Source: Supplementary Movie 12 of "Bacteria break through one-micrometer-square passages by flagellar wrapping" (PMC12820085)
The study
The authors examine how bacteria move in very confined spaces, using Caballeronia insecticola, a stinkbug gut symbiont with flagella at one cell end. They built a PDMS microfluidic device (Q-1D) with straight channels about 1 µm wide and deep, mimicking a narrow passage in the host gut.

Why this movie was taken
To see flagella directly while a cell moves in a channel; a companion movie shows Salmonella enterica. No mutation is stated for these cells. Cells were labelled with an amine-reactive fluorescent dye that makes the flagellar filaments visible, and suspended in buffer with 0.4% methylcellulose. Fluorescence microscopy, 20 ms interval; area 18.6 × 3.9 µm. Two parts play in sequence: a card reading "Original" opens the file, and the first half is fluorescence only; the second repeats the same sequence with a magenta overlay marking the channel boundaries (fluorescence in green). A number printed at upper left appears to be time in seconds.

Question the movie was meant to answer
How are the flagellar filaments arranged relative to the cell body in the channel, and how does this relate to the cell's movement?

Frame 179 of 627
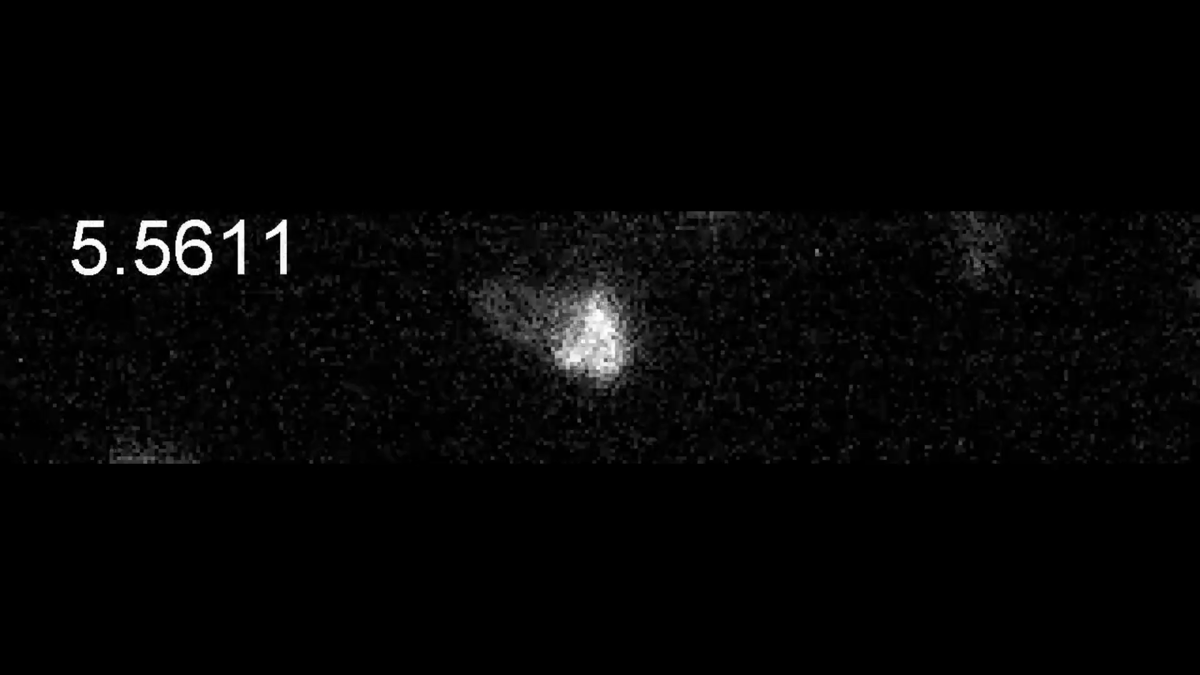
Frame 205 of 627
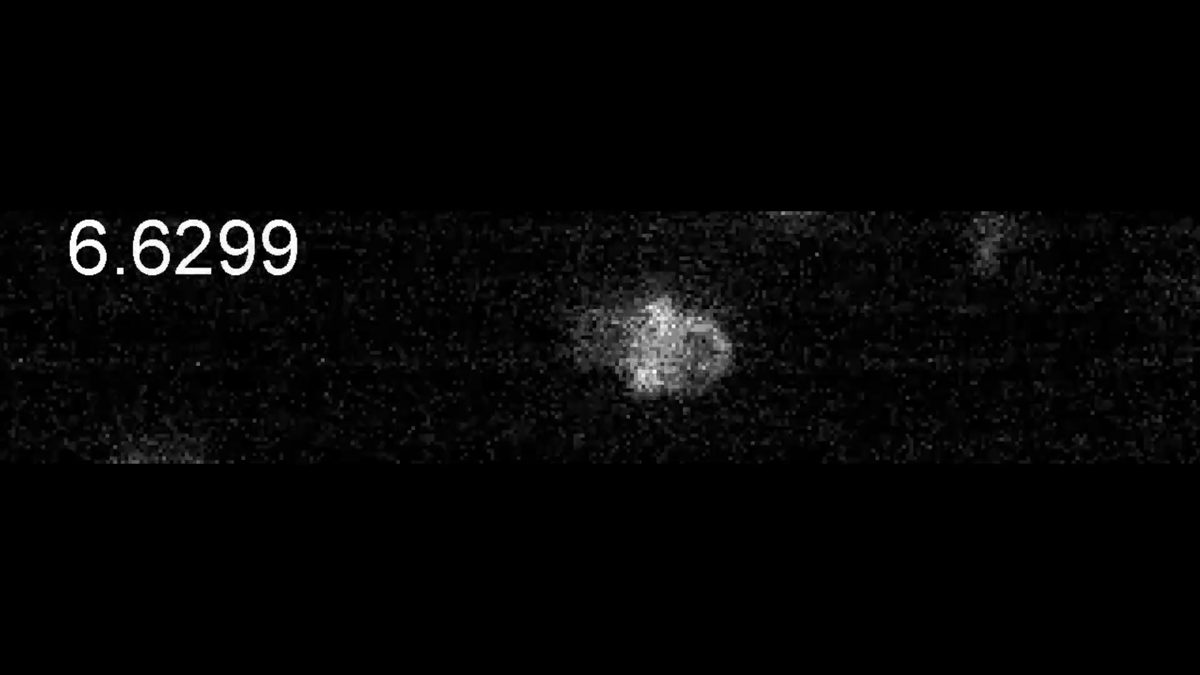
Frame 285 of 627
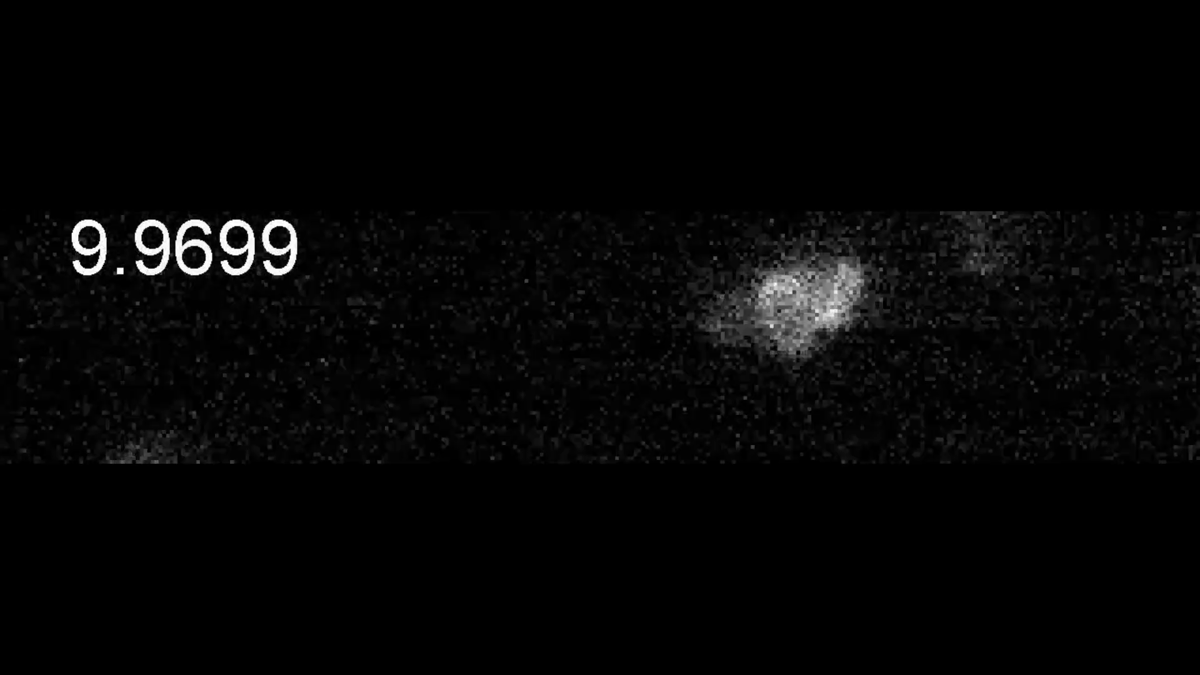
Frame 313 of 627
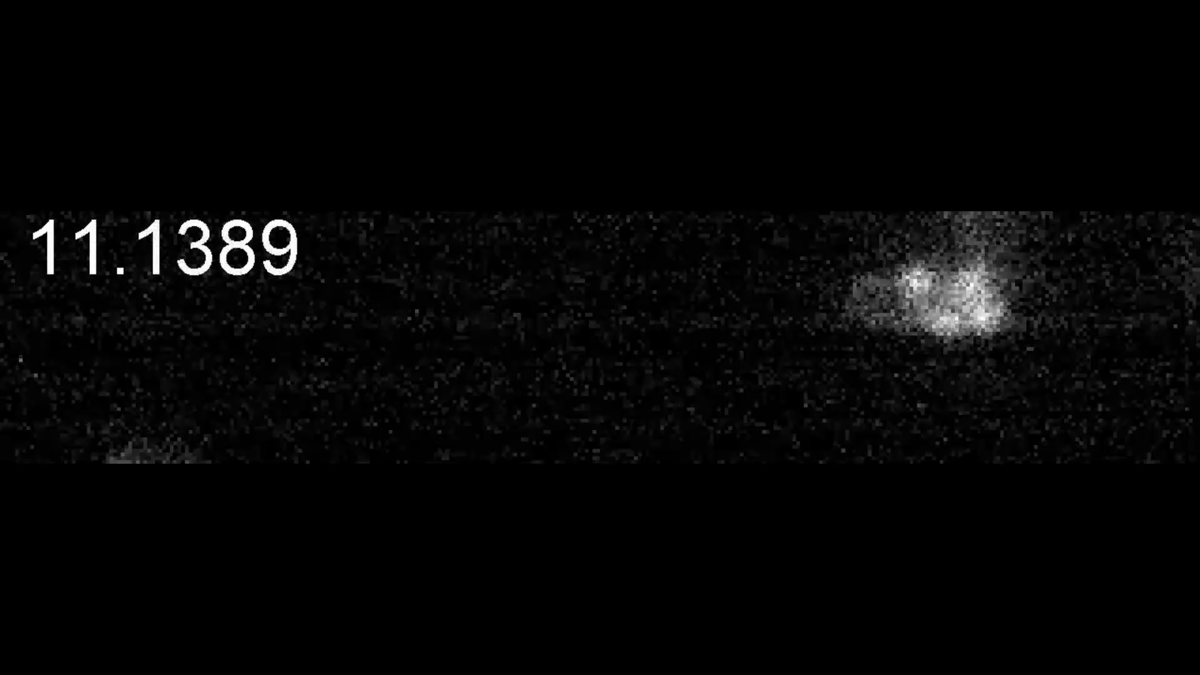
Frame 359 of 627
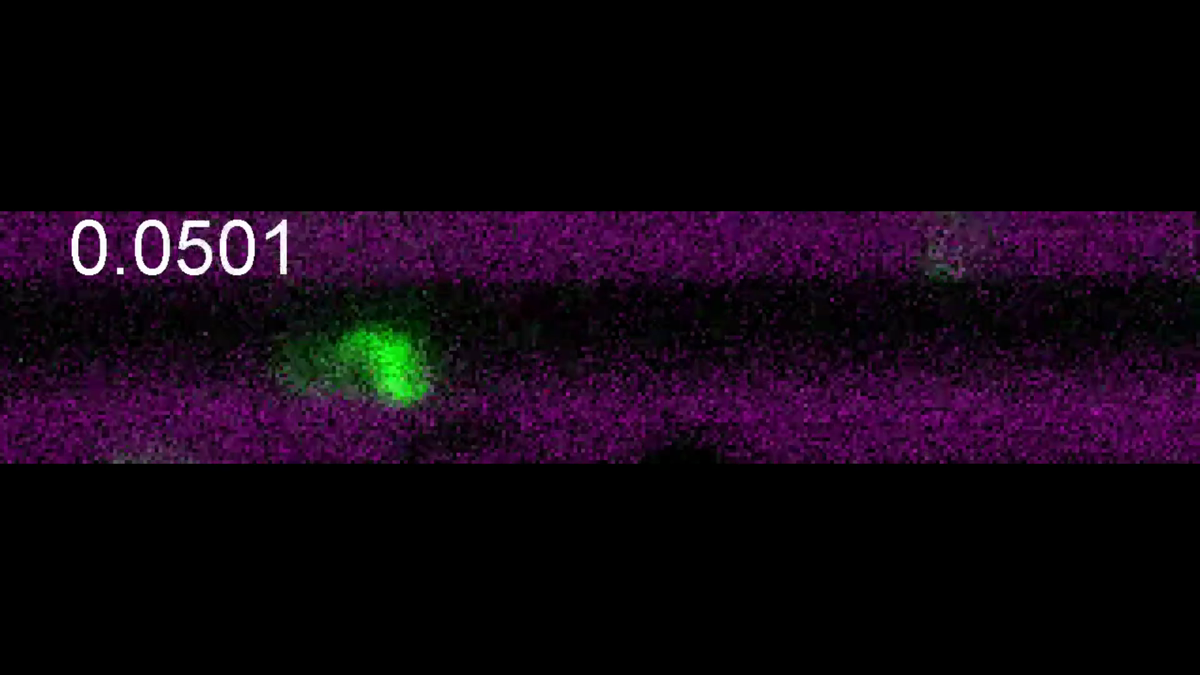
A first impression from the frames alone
The bundle opens into a flat, nearly static ring whose face, not its edge, is turned to the observer. Seen: a ring about 2 µm long and 1.6 µm or more across sits at the front and hardly changes for about 0.7 s while the cell creeps. It is wider than the clear lane. At 9.32 s it looks uneven, with a flattened side and two brighter nodes. A helix wound coaxially around a rod should appear as slanted bands from the side, not as an open circle, so this loop's axis seems roughly perpendicular to the travel axis. Its rough circumference (5-6 µm) is close to the contour length of the free bundle seen earlier (4-5 µm). Inference: most of the bundle may be bent into about one turn lying flat in the channel, as a distinct low-thrust state between wrapped and free. Forced bending by the walls, a stiff hook with weak motor torque, or a filament shape transition could each produce it.

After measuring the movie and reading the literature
Swimming bacterium's tail bundle briefly opens into ring
In one event in one cell, a stinkbug symbiont creeping through a narrow channel let the tail filaments wound round its body open for about one second into a wide loop seen face-on, while it had nearly stopped, before it compacted them and moved on.

This is one event in one cell. Motor rotation, depth and repetition could not be tested, so the cause stays open.

Caballeronia insecticola moves through tight passages by winding its polar flagella round its own body. The cell in this movie does so at about 2 µm/s, unwraps and backs up, rewraps, and from about 6.5 s slackens and stalls. At about 8.6-9.6 s the bundle shows as an open loop seen face-on.

The loop is real. A dark hole enclosed by a bright rim is present in 14 of 14 decoded frames 251-277 and in 0 of 93 frames from the wrapped, free and final periods. It also appears in 3 of 27 frames of the slackening period, so the ring is the clearest stage of a longer loosening. It measures about 1.9 by 1.5 µm, and its rim is about as bright as the free bundle, which suggests roughly one turn. The paper's wrapped coil is only about 1.0 µm across.

Several measurements go against the first reading. The loop is no wider than the lane (1.50 against 1.47 µm). It probably overlaps the front half of the body and does not simply lie ahead of it. Stillness is not shown: correlations resemble those of wrapped phases and the arcs drift. Flatness rests on one focal plane.

Movement was least before the ring: 0.04 µm/s at 7.1-8.2 s, 0.27 µm/s during it, 1.7 µm/s once compact again. My preferred reading, at about 50%, is that the wrapped bundle slackened as motor drive fell or paused, opened near the pole, was held face-on by the shallow channel, and was wound up again. Pseudomonas putida bundles come apart during pauses, and a loop opens near the hook as cells leave the wrapped mode, but those cells then push, and this one rewraps. Snagging at the wall or in the gap at the glass remains possible, because the same cell's free bundle earlier reached over 1 µm past the marked wall and the authors admit gaps. At 83 ms sampling, aliasing is unlikely but not excluded.

The source paper already names a ring state in B. anthina and in C. insecticola with the B. anthina hook, and reproduces it with a stiff hook. Its channel counts for 69 wild-type cells show no ring class, and the text on this movie mentions none. Another wild-type channel clip showed none in 264 frames, a weak test. What is left as new is small: one passing ring in one wild-type cell that is wrapped before and after. It is a lead, not a new state.

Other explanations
1) Wall or glass-gap snagging shapes the loop (about 20%). For: lower rim lies in the blurred margin; the same cell's free bundle earlier reached 1.1-1.4 µm past the marked wall; authors admit gaps. Against: the stall came first and the ring does move slightly with the cell. 2) The paper's stiff-hook ring state (about 15%). For: same topology, little movement. Against: this cell wraps before and after, so a fixed stiff hook is unlikely. 3) Rotating coaxial helix blurred or aliased (about 8%). For: 83 ms sampling cannot exclude aliasing, and stillness was not proven. Against: lasting open hole, uneven arcs, 1.9 µm size against a 1.0 µm coil. 4) Filament shape change (about 7%): not testable here. A plain defocused spot is unlikely because narrow arcs remain resolved.

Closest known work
Nearest: PMC12820085 (source; opened): the same ring topology in B. anthina, in hook-swapped C. insecticola and in simulation. PMC5711944 (Hintsche 2017; passages opened): pauses disassemble the bundle, and a loop opens near the hook on leaving the wrapped mode, unconfined and ending in pushing. PMC9021275 (passages opened): hook modulus and torque set wrapping or pull; no ring in the passages read. PMC6158295 (abstract only): wrapped and extended bundles in Helicobacter suis. Left as new: one passing ring in one wild-type cell that is wrapped before and after.

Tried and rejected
Duplicate or frozen frames: rejected, consecutive ring frames differ by 3-4 grey levels as elsewhere. Overlay half as a repeat: rejected, it is a replay. Stillness by correlation: failed to separate ring from wrapped phases. Wider than lane: not upheld. A check printed nothing and was rerun as a check. The blob tracker failed near 10.5 s and that point was left out. No B. anthina movie in the channel was available to compare ring sizes, and the S9 and S18 rings were not measured.

